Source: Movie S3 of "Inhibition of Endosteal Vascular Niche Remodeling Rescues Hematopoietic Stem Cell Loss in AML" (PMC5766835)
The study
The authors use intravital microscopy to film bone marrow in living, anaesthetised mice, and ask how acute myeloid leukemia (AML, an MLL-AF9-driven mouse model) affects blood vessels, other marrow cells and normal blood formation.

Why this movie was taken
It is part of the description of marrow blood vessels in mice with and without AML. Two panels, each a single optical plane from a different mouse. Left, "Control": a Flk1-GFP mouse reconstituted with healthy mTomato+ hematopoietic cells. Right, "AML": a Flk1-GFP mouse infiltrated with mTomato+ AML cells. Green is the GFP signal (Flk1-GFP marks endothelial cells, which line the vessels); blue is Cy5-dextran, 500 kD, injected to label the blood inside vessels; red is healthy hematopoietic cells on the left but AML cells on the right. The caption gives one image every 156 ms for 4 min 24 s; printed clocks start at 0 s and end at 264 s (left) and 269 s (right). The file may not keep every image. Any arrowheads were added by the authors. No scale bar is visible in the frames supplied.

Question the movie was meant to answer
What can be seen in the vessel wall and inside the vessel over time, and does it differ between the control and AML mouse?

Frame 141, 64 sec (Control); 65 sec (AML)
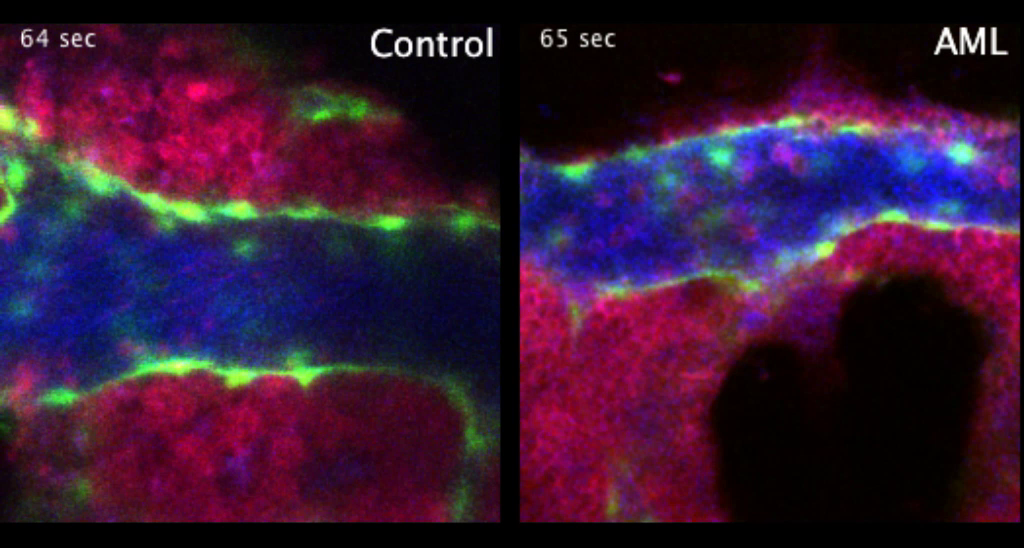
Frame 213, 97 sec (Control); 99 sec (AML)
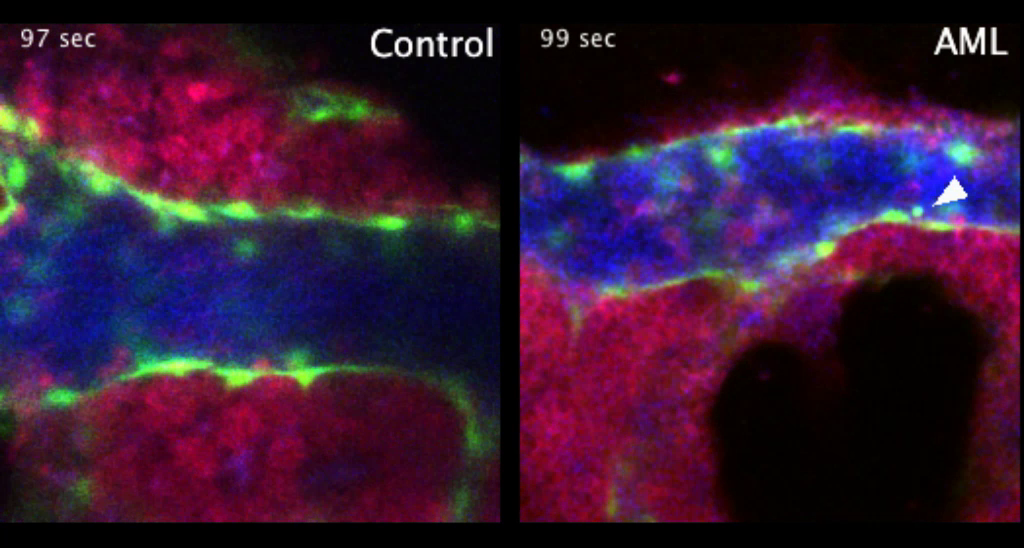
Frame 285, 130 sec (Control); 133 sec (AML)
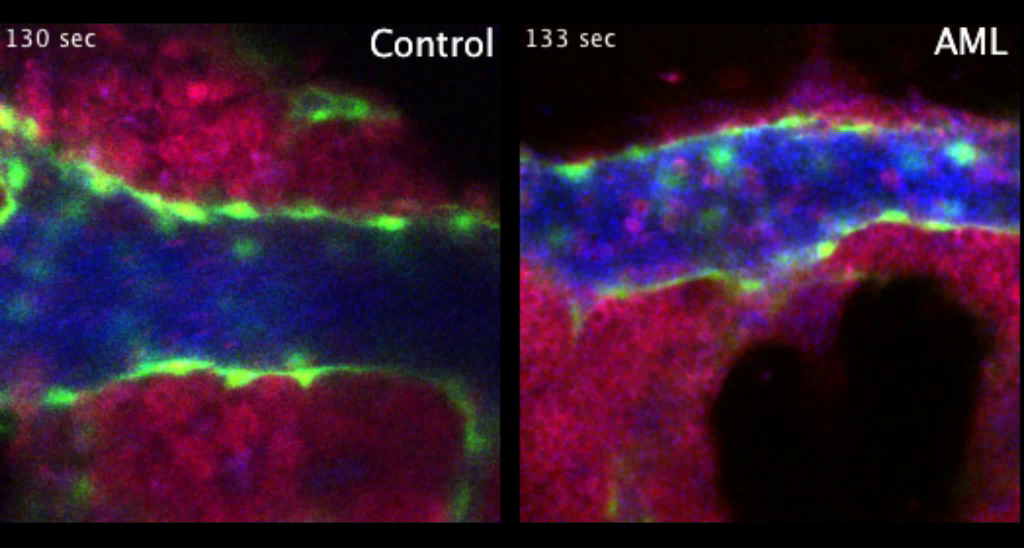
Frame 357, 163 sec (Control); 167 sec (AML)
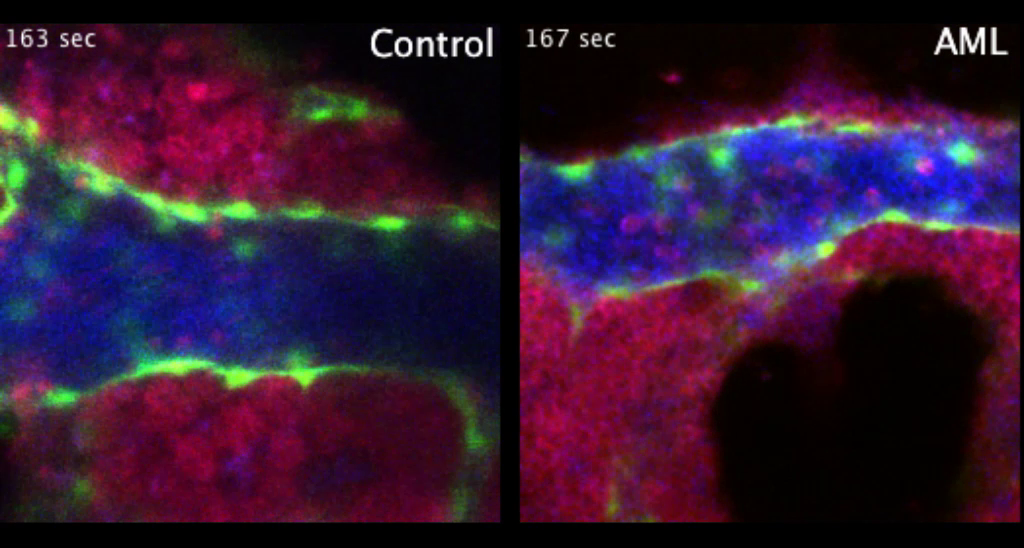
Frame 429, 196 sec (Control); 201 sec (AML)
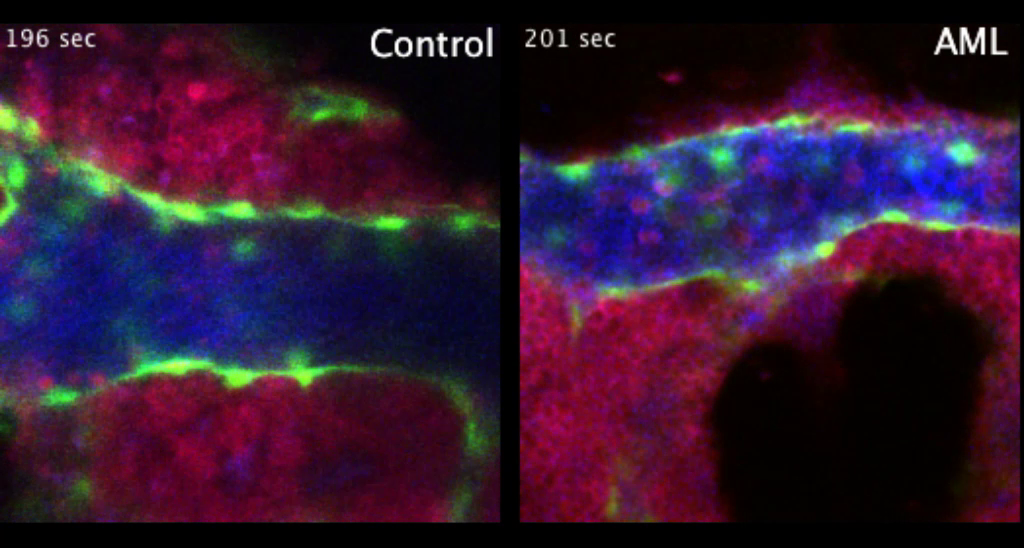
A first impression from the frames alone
A nearly cell-sized body carrying both GFP and mTomato signal travels downstream. Frames: at frame 279 a compact GFP-bright body, much larger than the other marked particles, carries some mTomato signal; the notes follow it through three successive images with both signals moving together. The frame 573 overlap, by contrast, separated within two images. Inference: it could be a whole detached endothelial cell, an endothelial-AML cell conjugate, an AML cell that has taken up endothelial material, or an autofluorescent dying cell. Each would mean something different about contact between leukemia and the vessel wall.

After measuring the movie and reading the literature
Large endothelial fragment drifting beside a leukemia cell
Once in this movie, the largest green particle in the blood of a leukemic mouse, probably a piece of vessel wall, drifts right next to a red leukemia cell for about 1.4 seconds; whether the two are stuck together was not tested and chance remains possible.

In mice with this leukemia, vessel-wall pieces circulate as small green particles. The authors report 1-4 um endothelial debris and follow some with arrowheads. One arrowhead, at about 130 s, marks the body that the first reader called nearly cell-sized and both green and red.

The body is real. It appears faintly at frame 278, is bright at 279-281, and moves about 160 px downstream in some 1.4 s. Its green part is the largest in the movie: 3 of 179 bright detections exceed 11 px in width, and all three are this body. That is roughly 5.5-6 um, above the paper's debris range but smaller than the red cells (about 7 um).

"Carrying both signals" needs correction. The red has its own centre and extends beyond the green, and it exceeds what green-dominated particles leak into red. This is a green fragment overlapping or beside a red leukemia cell. The distance is uncertain, about 4 to 12 px depending on the method, though fairly steady by each. Autofluorescence and a lone endothelial cell are poor explanations; partial uptake is not excluded.

Whether the two are attached is untested, and several measurements speak for caution. Red cells lie close to 12-23% of random points. The colour ratio is not exceptional: 13 of 108 other large detections exceed 0.45. Three of the other 18 longer tracks also stay red-positive for three frames. At 278 the two are in different focus. In favour, in seven other encounters, picked for high red, the partner arrived or left within a few frames; departure was seen in five, and two were still paired in the last image shown. With one event, lost after 281, I put attachment at about 45% and chance at 30%.

The first list missed one rival: the leukemia cells carry a GFP retrovirus themselves. Circulating red cells are weak in green here, so this is less likely (about 18%), but a dying leukemia cell with condensed GFP remains possible.

The paper reports the debris and points at this body, but not the pairing; its debris gate is mTomato-low and would leave such pairs out. A later study with the same reporter shows endothelial vesicles attached to and inside neutrophils and monocytes, and more vesicles in AML. A leukemia cell as partner would be a modest extension. The three other movies opened are too slow to test it. Raw channels, or imaging flow cytometry for endothelial markers on mTomato+ blood cells, would decide.

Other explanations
1. Chance companion in the same stream, about 30%. For: red-cell density, neighbours in laminar flow staying together, 3 of the other 18 longer tracks with three consecutive red-positive frames, focus difference at 278. Against: steady distance in the one track seen.
2. GFP-bright or dying AML cell, or an AML-AML pair, about 18%. For: the leukemia was made with an MLL-AF9-GFP retrovirus and is GFP/mTomato double positive, so GFP does not prove endothelium; red lies over part of the green. Against: sampled red cells are weak in green (G/R median 0.06, 95th percentile 0.19, maximum 0.59, n=200 detections), and the green is off-centre and smaller than the cell. A condensed GFP+ apoptotic body stays possible.
3. A whole detached endothelial cell, possibly touching an AML cell, about 4%. For: largest green body of the movie. Against: about 5.5-6 um.
4. Autofluorescence or bleed-through alone, about 3%. Against: red extends where green is low; red exceeds bleed-through. Blue excess (20-30) is positive but within the 5-95% range of other green particles (-23 to 39).

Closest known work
Nearest: PMC11496675 (opened in part; Nat Commun 2024). Same Flk1-GFP reporter with an MLL-AF9 membrane-tomato model; large endothelial vesicles (about 3 um, 3.4 um in AML) increased in AML; in Flk1-GFP marrow, GFP+ vesicles lie attached to and inside immune cells such as neutrophils and monocytes; in AML the share of GFP+ immune cells changes. Same: endothelial material bound to blood cells. Left as new, if attachment is real: the partner is an AML cell, seen in flow, with a larger fragment. I did not find AML cells named as the partner in the passages read; the whole paper was not read.
PMC5766835 (opened): source; debris alone.
PMC5112695 (search result only, not opened): endothelial vesicles passing an endothelial protein to leukocytes. PMC10196356 (search result only, not opened): circulating tumour-derived endothelial cells in lung cancer.

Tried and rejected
One body with both colours evenly mixed: rejected, sizes and centres differ. Bleed-through only: rejected. Spliced or repeated frames: none. Colour ratio as proof of something special: rejected, 13 of 108 other large detections also exceed 0.45. Persistent red as proof of attachment: rejected, 3 other tracks show it. A claim that all other encounters separate: narrowed, departure was seen in 5 of 7. A combined tracking and random-position script gave no output and was redone as checks. An earlier script failed on a missing module. Other movies: too slow.

